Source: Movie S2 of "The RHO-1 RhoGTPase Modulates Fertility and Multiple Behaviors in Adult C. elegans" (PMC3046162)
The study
RHO-1 is the single C. elegans RhoA ortholog and is essential in development. The authors use transgenes switched on by heat shock, or expressed only in cholinergic neurons, to raise RHO-1 signalling (constitutively active RHO-1(G14V)) or inhibit it (C3 transferase), and examine adult behaviour and anatomy.

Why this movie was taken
It is part of the locomotion analysis. Adults carrying the integrated transgene hsRHO-1(G14V) (nzIs1) were heat shocked at 33°C (standard protocol: two 60 min rounds separated by 30 min at 20°C, in one-day-old adults) and filmed after 24 hours of recovery at 20°C. Single greyscale view through a stereomicroscope with several worms in the field; no fluorescent marker and no wild-type animals described for this movie. The methods state capture at 10 frames per second for two minutes, but this file has 600 frames, about 299 distinct, so its real duration is uncertain. No clock or scale bar. Some animals may be touched during filming; this is not certain.

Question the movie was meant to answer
How do adults move, if at all, 24 hours after induction of active RHO-1 throughout the body?

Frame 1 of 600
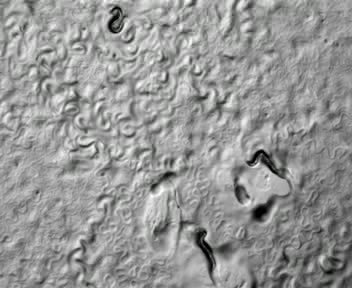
Each adult is a pressurised tube enclosed by cuticle, bent by four quadrants of body wall muscle. Normally, cholinergic motor neurons excite muscle on one side while GABAergic neurons relax the opposite side, and the alternating dorsal and ventral bends travel along the body to push the worm over the agar. In earlier work on *C. elegans*, active RHO-1 raised acetylcholine release from motor neurons, partly by inhibiting the diacylglycerol kinase DGK-1. RHO-1 also acts on actin and myosin through Rho kinase. Because the heat shock promoter expresses G14V, which is locked in the GTP-bound state, across most tissues, any defect here could arise in neurons, muscle or elsewhere.

Three adults are clearly visible, and none holds an even sinusoid. One is folded into a compact S; one is sharply bent at one end and nearly straight along the rest, beside a patch of disturbed agar; the third is mostly straight with a hooked end. This suggests bending is uneven along the body, perhaps from excess contraction or failed wave propagation. The lawn carries many tightly curved tracks, so worms have crawled here, though smaller larvae or movement before heat shock could have made them. One frame cannot distinguish paralysis from a pause.

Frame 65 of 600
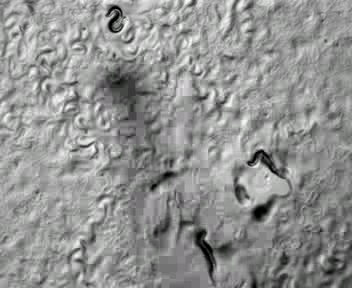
None of the three adults crawls over this interval. Each image is held for three file frames, so only about 21 new images pass: about two seconds at the stated 10 images per second, or about 13 if the film spans the full two minutes. Two worms hold their bends almost unchanged. The compact S-shaped worm moves one end: its hook first deepens, with the tip curling in toward the body, and then opens partway as the tip swings outward, while the rest of the body stays in place. Muscle on each side near that end can therefore probably still shorten in turn, but no bend travels along the body to give thrust. This fits weak or poorly coordinated motor drive better than complete paralysis in that animal. The held curves could reflect sustained muscle tone from excess acetylcholine, but a quiet worm that has simply stopped would look much the same over so short a time.

The blurred shadow that arrives near the S-shaped worm is probably a pick held above the agar, with no contact visible yet. If it touches, touch neurons should recruit the command interneurons, testing whether these worms can move but fail to start on their own.

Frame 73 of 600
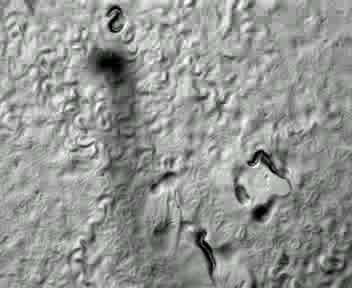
All three adults hold their postures, and no bend travels along any of them. The S-shaped worm keeps both curves, so the tip movement seen earlier was not the start of crawling. At the stated rate this is under a second. A wild-type adult crawling on food typically covers only a fraction of its body length in that time, so the stillness adds little evidence for paralysis over a pause.

The probable pick comes close to the S-shaped worm, draws back slightly and then looks darker, perhaps because it is being lowered to the agar, but it does not visibly touch the animal. The lack of response is therefore not a failed touch test. The gentle-touch neurons respond to mechanical force on the body wall through MEC-4 channels, and a passing shadow should not activate them. Whether RHO-1(G14V) has left the route from touch neurons to motor neurons and muscle working is still untested here.

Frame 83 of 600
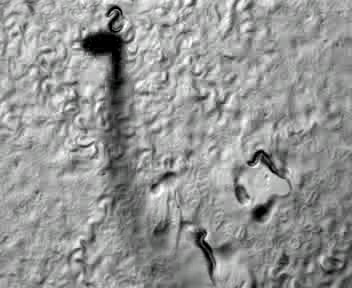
All three adults still hold their postures, and the S-shaped worm keeps both bends even as the pick comes down beside it. The tool's edge is now sharp, so it is close to the plane of the agar, which supports the earlier guess that it was being lowered. It ends next to the worm's near curve, but with no visible indentation or displacement of the body, contact cannot be confirmed.

The stillness therefore does not yet show a failed touch response. If the pick has only just reached the cuticle, the response may still be to come: in wild-type worms, gentle touch usually triggers reversal or forward acceleration within about a second, as touch neurons act through command interneurons on the motor neurons. The next moments should show whether this worm can produce a travelling bend when pushed, or only a local bend like the earlier tip movement.

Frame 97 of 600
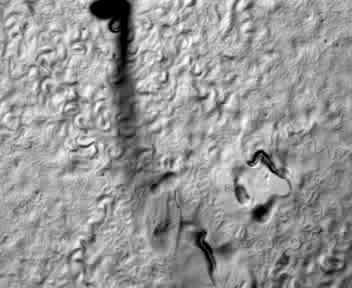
The S-shaped worm makes no visible escape as the pick passes over it. The tool first hides the near curve while the far curve keeps its shape. It then moves on to cover the far end, and the near curve reappears in almost the same place, still tightly bent. The worm has neither crawled away nor been dragged, so any contact was light, or the pick passed just above the cuticle.

If it did touch, the muted response would suggest a block somewhere between touch neurons, command interneurons, motor neurons and muscle. The earlier tip movement argues against complete muscle failure, at least in that region. Sustained contraction driven by excess acetylcholine could also hold the curves, but this view cannot separate these possibilities. Movement in the hidden part could also be missed, and only about five new images pass, half a second at the stated rate.

The other two adults, away from the tool, keep their postures.

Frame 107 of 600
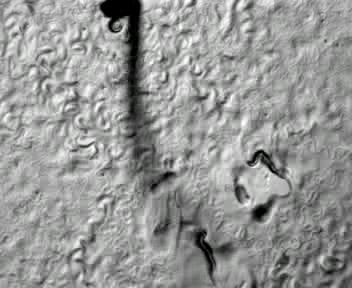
The S-shaped worm still produces no escape: its exposed end stays tightly hooked in the same place while the pick shifts sideways across the rest of it. The hook looks more open than before, but mostly because the tool has uncovered more of it, so I would not count this as uncurling. The end is neither dragged along nor pushed aside, so firm contact with this part is still not shown.

Only about three new images pass, a third of a second at the stated rate, so a wild-type adult that had just felt the pick might also not yet have begun to reverse. The stillness is compatible with poor motor output or sustained contraction, but it cannot yet be called a failed response, and the covered portion could be moving unseen. The two undisturbed adults also hold their postures.

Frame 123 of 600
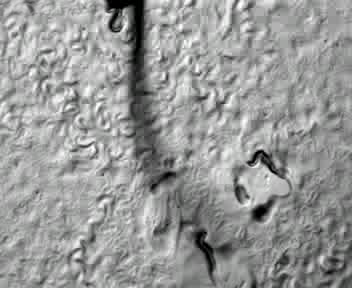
The pick now probably presses on the S-shaped worm, because the body is displaced when the tool briefly draws back. The part it had hidden is still folded over, so no escape was under way out of sight, but the S is drawn out: its upper bend lies most of a body width farther from the lower curve than before the pick arrived, and its free limb is steeper and straighter. A stretch in the direction the pick has been moving is most simply passive, though some muscle shortening underneath cannot be excluded. By the time the pick returns, the exposed curve looks longer and narrower for the same reason, so this is weak evidence for active bending.

The touch neurons in this part of the body wall have therefore probably been stimulated, making the next moments a real test of the touch response. So far no bend travels along the body. The whole interval is only about five new images, half a second at the stated rate.

The other two adults do not visibly change posture.

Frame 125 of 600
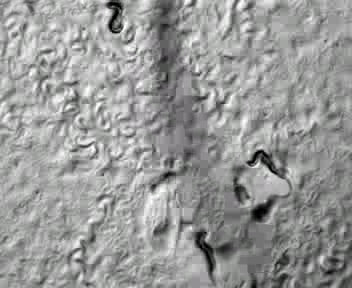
The pick lifts off the S-shaped worm and leaves one end bent to a new shape, so contact now looks very likely. When last seen, the free limb of the upper hook pointed back alongside the body. It now lies out to the side, its tip carried more than a body width away, and the pick covered exactly this part in between. The tool most simply pushed it there, though a rapid active swing under the tool would look the same.

The rest of the S stays folded in almost the same place, so the worm has not yet escaped. That is not a failed touch test: this is the first image after release, and a response would only now be starting. If the touched end is the head, the touch neurons ALM and AVM should act through the AVD and AVA command interneurons to drive the body backward, away from the pick.

The other two adults do not change over this very short interval.

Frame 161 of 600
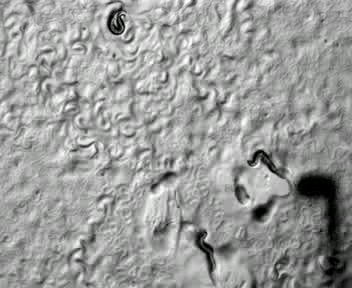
The S-shaped worm now withdraws strongly from the place where it was touched. Within about two new images of the pick lifting, the touched end slides back along the body's own path by roughly a quarter of a body length, leaving an empty groove where its hook had lain, while the far part winds into a tight coil. With no tool nearby, the worm's own muscle must drive this. Withdrawal from the touched end, so soon after release, suggests that touch neurons, command interneurons and motor neurons are still connected, although a spontaneous slide remains possible.

The sliding slows but does not stop. Late in the interval the leading end emerges from the coil and hooks toward the opposite side, so muscle on both sides can shorten in turn. Sliding along its own track needs bends that shift along the body, as in a reversal, but the path is wound so tightly that the worm stays on the spot. Excess acetylcholine could deepen the bends and turn an escape into a coil; RHO-1(G14V) in muscle could contribute.

The pick now approaches the sharply bent worm near its straighter end, without visible contact. That worm and the third adult hold their postures.

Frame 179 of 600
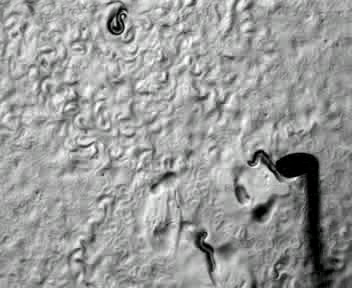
The sharply bent worm still makes no visible response as the pick comes down beside its straighter part. Its hooked end keeps the same shape, and no bend starts along the body. The pick only becomes sharp at the end of the interval, when a bright rim beneath it suggests it has reached the agar or its liquid film. The nearby body may be slightly deflected, but this is too small to prove touch. Any touch has therefore probably only just begun, and stillness so far says nothing about the touch circuit.

The coiled worm keeps moving, though slowly. Its leading end pushes a little farther out of the coil and stays hooked away from the body, while the end that was touched draws in on the other side. The slide that began when the pick lifted is thus still running down, with bends on opposite sides along one body. In wild-type worms a touch-evoked reversal is usually followed by a deep turn and renewed forward crawling, the whole sequence taking about 10 s (PMC3614513). Here the body shifts only along its own coil, and no straightening follows yet. The third adult is unchanged.

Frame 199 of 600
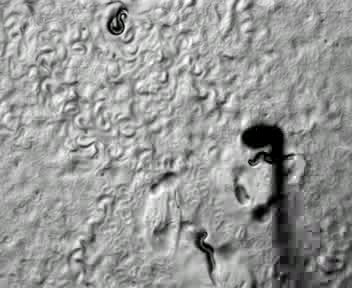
The sharply bent worm has now clearly been touched, yet it does not crawl away over the few images that follow, under a second at the stated rate. As the pick strokes down across its straighter part and back up, that part swings round in the direction of the return stroke and stays there after the tool lifts off it. The hooked end remains in place, so the body pivots without being dragged. The swing is probably passive, since it follows the tool and no bend travels along the body.

This is the first clear touch to this worm. The moved part tapers to a thin end and is probably the tail; tail touch normally drives forward acceleration through PLM touch neurons and the PVC and AVB command interneurons. The missing escape could reflect failed sensing, command, motor output or muscle contraction, but a response may still come. The S-shaped worm did withdraw once the pick lifted, so a lost touch response is not common to all these animals. That worm now comes to rest in its coil. The third adult holds its posture.

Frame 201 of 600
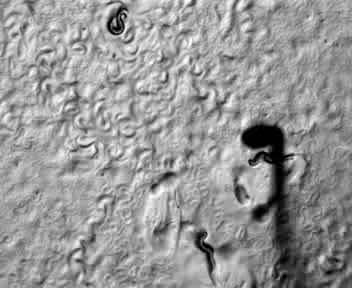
No new image arrives in this interval: the same picture is being held, so none of the three adults has had time to move, and the apparent stillness says nothing about muscle or touch. The touched worm is simply seen more sharply, with its hooked end and the wavy bends next to it, and its thin, probably tail, end where the stroke left it.

The pick has not fully cleared this worm, because its shaft still crosses the midbody from above. It may be out of contact, but it hides part of the body and could still be pressing on it. The missing escape is best judged once the tool is gone, especially since the S-shaped worm withdrew only after the pick lifted. That worm remains wound, and the third adult holds its bends.

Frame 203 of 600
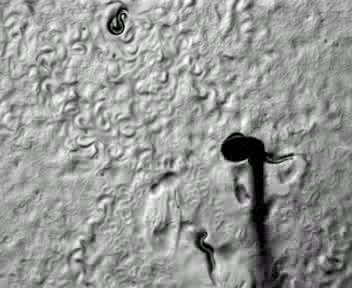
The sharply bent worm now gets a second stimulus, this time at its hooked end, and shows no response yet. The pick drops from above the lawn onto or beside that end within a single image step. It sharpens and gains a bright rim, suggesting it has reached the agar or its liquid film, but it hides the hook, so pressure on the cuticle is not proven.

If the hooked end is the head, as I guessed from the tapered tail, touch there would normally act through ALM and AVM, then the AVD and AVA command interneurons, to drive reversal and push the tail backward. The tail tip stays put, but one image step, a tenth of a second at the stated rate, is too short to call this a failure.

The midbody, uncovered as the shaft shifts, shows only a shallow curve, and the tail was not dragged. The shaft was therefore probably above the worm earlier, not pressing on it as I suggested. The coiled worm and third adult are unchanged.

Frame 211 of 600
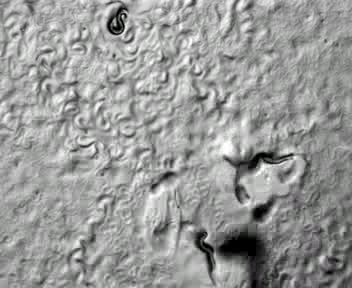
The sharply bent worm still produces no escape reversal after the second stimulus. As the pick pulls back across the hooked end in one quick step, it leaves newly marked agar and that end appears rearranged: the compact hook is replaced by an outstretched, less distinct line, part of which may be a groove. This makes contact likely. The change was probably passive, because it appeared with the stroke, although brief muscle shortening under the tool cannot be excluded.

The probable tail keeps its position and shape. If the stroked end is the head, a reversal would need bends starting near the tail and pushing it backward, but none appears. A second missing escape, after touch at the other end, would make a fault in just one touch pathway less likely than a shared problem in command, motor output or muscle. Only about three new images have passed, however, so a delayed response remains possible; the S-shaped worm's withdrawal became clear two to three images after release.

The coiled worm stays wound. The third adult also holds its posture, with the blurred pick now beside it but probably above the agar.

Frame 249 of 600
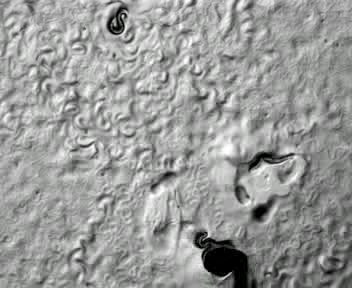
The third adult is now pushed by the pick and bends without crawling away. It holds its posture while the pick is absent and after the tool lands beside its straighter end. Late in the interval, the pick advances and that part swings round to lie along the tool's edge, while the hooked end stays in place. The swing is probably passive because it follows the pick. The body is therefore flexible enough to fold, arguing against uniform rigid contraction. The hook looks tighter, from either the push or local muscle shortening, and any escape response may still be to come.

The sharply bent worm, about 14 new images after its second stimulus (at least 1.4 s at the stated rate), still sends no bend along its body. The S-shaped worm had already withdrawn within two to three images of release, so this worm's failure now looks real, in sensing, command, motor output or muscle. The line I described as its outstretched end has faded, so it was probably a groove or image residue; the visible end remains curved downward. The coiled worm stays wound and at rest.

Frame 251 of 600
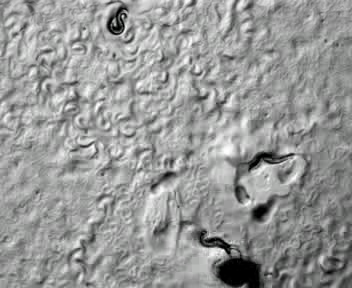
The third adult opens out again as the pick draws back, and it still does not crawl. In a single step, the part that lay along the tool swings to point toward it, and the tight fold at the hooked end loosens into an open hook. Both changes coincide with the withdrawal, so they are probably passive: the compressed body springs back through its elastic cuticle and internal pressure, or is drawn out by the tool. Fine strands joining its near end to the pick, perhaps liquid film or sticky lawn, make some pulling plausible, though one could be the thin tail.

The tighter hook in my last note therefore came mainly from the push, not from local muscle shortening. The bends that remain do not travel along the body, but the first image after release is too soon to judge an escape. The coiled and sharply bent worms hold their postures.

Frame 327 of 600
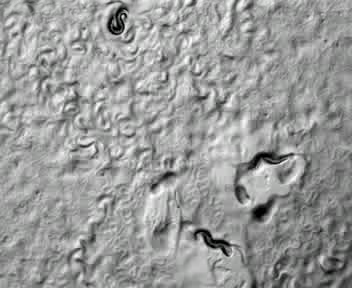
The third adult now sends a bend part way along its body by its own muscle, but gains almost no ground. As the pick leaves, its hooked end swings outward and bends toward the opposite side, and the original bend next to it moves down the body to about the middle of its visible length. The new, opposite bend follows behind it. This takes about 13 images, just over a second at the stated rate. Elastic recoil should open bends at release, not move one along and build its opposite, so dorsal and ventral muscle are probably alternating in sequence. If the hooked end is the head, this is the head-to-tail order of forward crawling.

The wave then stalls. The far part of the body does not shift, the hooked end moves less than a tenth of a body length, and the new posture holds. The fault therefore looks less like lost alternation than a failure to keep the rhythm going and carry the wave to the far end. As in the S-shaped worm, movement follows release from the pick, consistent with a touch response.

The fine strands remain without the pick, so they were probably grooves. The sharply bent worm still has not crawled away, and the coiled worm stays wound.

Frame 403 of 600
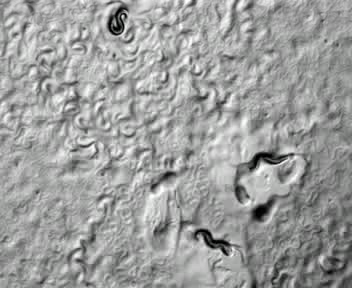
None of the three adults crawls over this interval, about 25 new images with no tool in the field. The third adult holds the posture its bend left behind, so the travelling bend was a single brief burst. The coiled worm stays at rest. The sharply bent worm may be moving very slowly at the end that was stroked: the bend there deepens slightly and the tip begins to turn outward, by only a fraction of a body width. Before it was touched this end did not shift at all, so weak muscle shortening is possible, though slow mechanical recovery from the stroke would look similar.

Even a paused wild-type worm often keeps swinging its head from side to side, yet no such movement is resolved here. This suggests that motor activity between bursts is low. The held bends need not mean constant muscle contraction: the liquid film that presses a worm onto the agar could hold an inactive body in a curve. Excess acetylcholine with sustained contraction and weak motor output both remain possible, and without heat-shocked controls, lingering effects of heat cannot be separated from RHO-1(G14V).

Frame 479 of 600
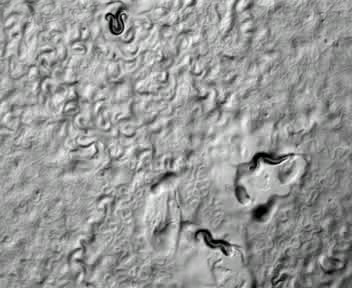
The coiled worm begins to unwind without a new touch, so its motor system can start movement on its own. It stays at rest for most of the interval. Over about the last eight images, the end that was touched earlier, and had been drawn in, pushes out of the coil and hooks away from the body, while the opposite end begins to slip back. The worm is thus starting to move along its own path in the direction opposite to its earlier withdrawal. Bending this end outward probably requires muscle on the previously stretched side to shorten; elastic recoil alone would be expected only to straighten it.

The coil had been at rest for about 90 images, 9 s at the stated rate and longer if the film is slower. Wild-type worms complete a whole touch escape, reversal and turn included, in about 10 s (PMC3614513), so this pause may be abnormally long. The middle of the body stays put, and both ends now turn outward from a U. The defect again looks like rare, slow bursts of motor activity that give no travel.

The other two adults stay in place. At the stroked end of the sharply bent worm, the tip now hooks slightly outward.

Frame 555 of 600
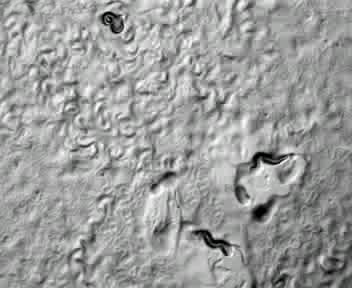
The coiled worm now slides along its own body with no tool in the field. The end that had begun to emerge reaches out and winds slowly into a tight ring, while the opposite end is drawn into the U and nearly disappears. One end gains what the other loses, so the whole body is moving along its path, as in crawling. But the leading end turns so sharply that the path closes into a ring, and the worm stays within a tenth of a body length of where it was. The deepening ring probably needs muscle on its inner side to keep shortening without the opposite side taking over in time. An imbalance of excitation over inhibition is a plausible cause, not tested here.

The third adult's hooked end straightens early in the interval and then holds, through relaxation of the inner muscle or contraction opposite it. The bends in the rest of its body stay where they were, so this burst, unlike its earlier one, does not travel.

The sharply bent worm stays in place. The bend near its stroked end deepens a little more, with no movement in the rest of the body.

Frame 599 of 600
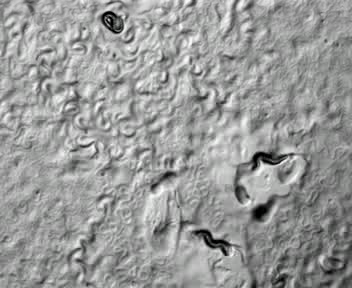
The S-shaped worm coils itself up again, with no tool nearby. Over about seven images, the tight ring at one end widens into a loop that takes in much more of the body. The worm then settles into a closed oval, with only small further changes. It has thus gone from coil to open U and back without leaving its spot, so coiling does not need a fresh touch.

One side's muscle again dominates over a long stretch, or the worm continues to slide round inside its own bend, as it has just been doing. Body muscle can therefore be recruited along much of its length. What is missing is a sustained, evenly alternating wave that would turn this into travel. A bias toward one side, from unbalanced excitation and inhibition, is a plausible cause but is not tested here.

The third adult holds its posture. At the stroked end of the sharply bent worm, the slow deepening of the bend continues slightly. By the film's end, all three have stayed in place: severely uncoordinated, but at least two are clearly not paralysed, and the sharply bent one may still contract weakly near one end.

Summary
A worm crawls when motor neurons alternately contract dorsal and ventral body wall muscle and the bends travel along the body. None of the three adults sustained such a wave. Each image is held for three file frames, so the film has about 200 images: 20 s at the stated 10 per second, or up to two minutes. The S-shaped worm moved one end before the pick arrived, was very probably touched (frames 97–123), and as the pick lifted withdrew that end by about a quarter of a body length along its own track, into a coil (frames 125–161). The slide ran down by about frame 182. After a long rest it slid the other way, from about frame 456, opened into a U, wound one end into a ring (to 555) and coiled again (by about 582), staying within about a tenth of a body length. The sharply bent worm was swung by the pick (frames 179–190) and stroked at its other end (203–211), but never crawled; the bend at the stroked end then deepened very slowly. The third adult was pushed (frames 244–249), then sent one bend to about mid-body (265–304) before stalling; its end straightened later (485–515). Muscle can therefore alternate and shift bends, but in brief, rare bursts that give no travel. Excess acetylcholine release, known from earlier work, is one possible cause.

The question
Partly answered. These adults stay in place 24 hours after induction: none crawls away, even after touch. At least two are not paralysed, because they bend and shift bends with no tool nearby (frames 125–182, 265–304 and 456–582). The sharply bent worm shows only a slow change at its stroked end, which could be weak contraction or mechanical recovery. "Severely uncoordinated, with local or whole-body bending but no propulsion" fits best. In the companion films, adults with RHO-1(G14V) only in cholinergic neurons (Movie S1) keep crawling with deep, loopy bends, whereas heat-shocked adults expressing the inhibitor C3 transferase (Movie S4) also fail to crawl away after the pick. Loss of travel 24 hours after heat shock is therefore not unique to active RHO-1, and neither film is a heat-shocked wild-type control. With three animals and uncertain timing, the film cannot attribute the defect to RHO-1(G14V) rather than heat, or place it in neurons, muscle or another tissue.

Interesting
1. One worm slides back and forth along its own coil (frames 125–582). Its motor circuit still moves the body along its path, but one-sided bends wind that path up. The sliding is clear; a bias from unbalanced excitation and inhibition is a guess. Calcium imaging of dorsal and ventral muscle, with the vulva marking the ventral side, would test it, as would heat-shocked animals without the transgene.

2. Movement followed release from the pick in two animals (frames 125–161 and 265–304), and in one the touched end withdrew. Touch may still reach the motor circuit. Confidence is low to moderate, because one of them later moved just as much without touch. Repeated calibrated touches and sham approaches, with imaging of touch neurons and command interneurons, would separate these.

3. The third adult's bend travelled from the hooked end to about mid-body and stopped (frames 265–304). If that end is the head, forward waves may start but fail to spread along the nerve cord. The travel is clear; the head's identity and the cause are not. Higher magnification would identify head and tail; optogenetic activation of motor neurons or muscle along the body would test whether each region can respond.

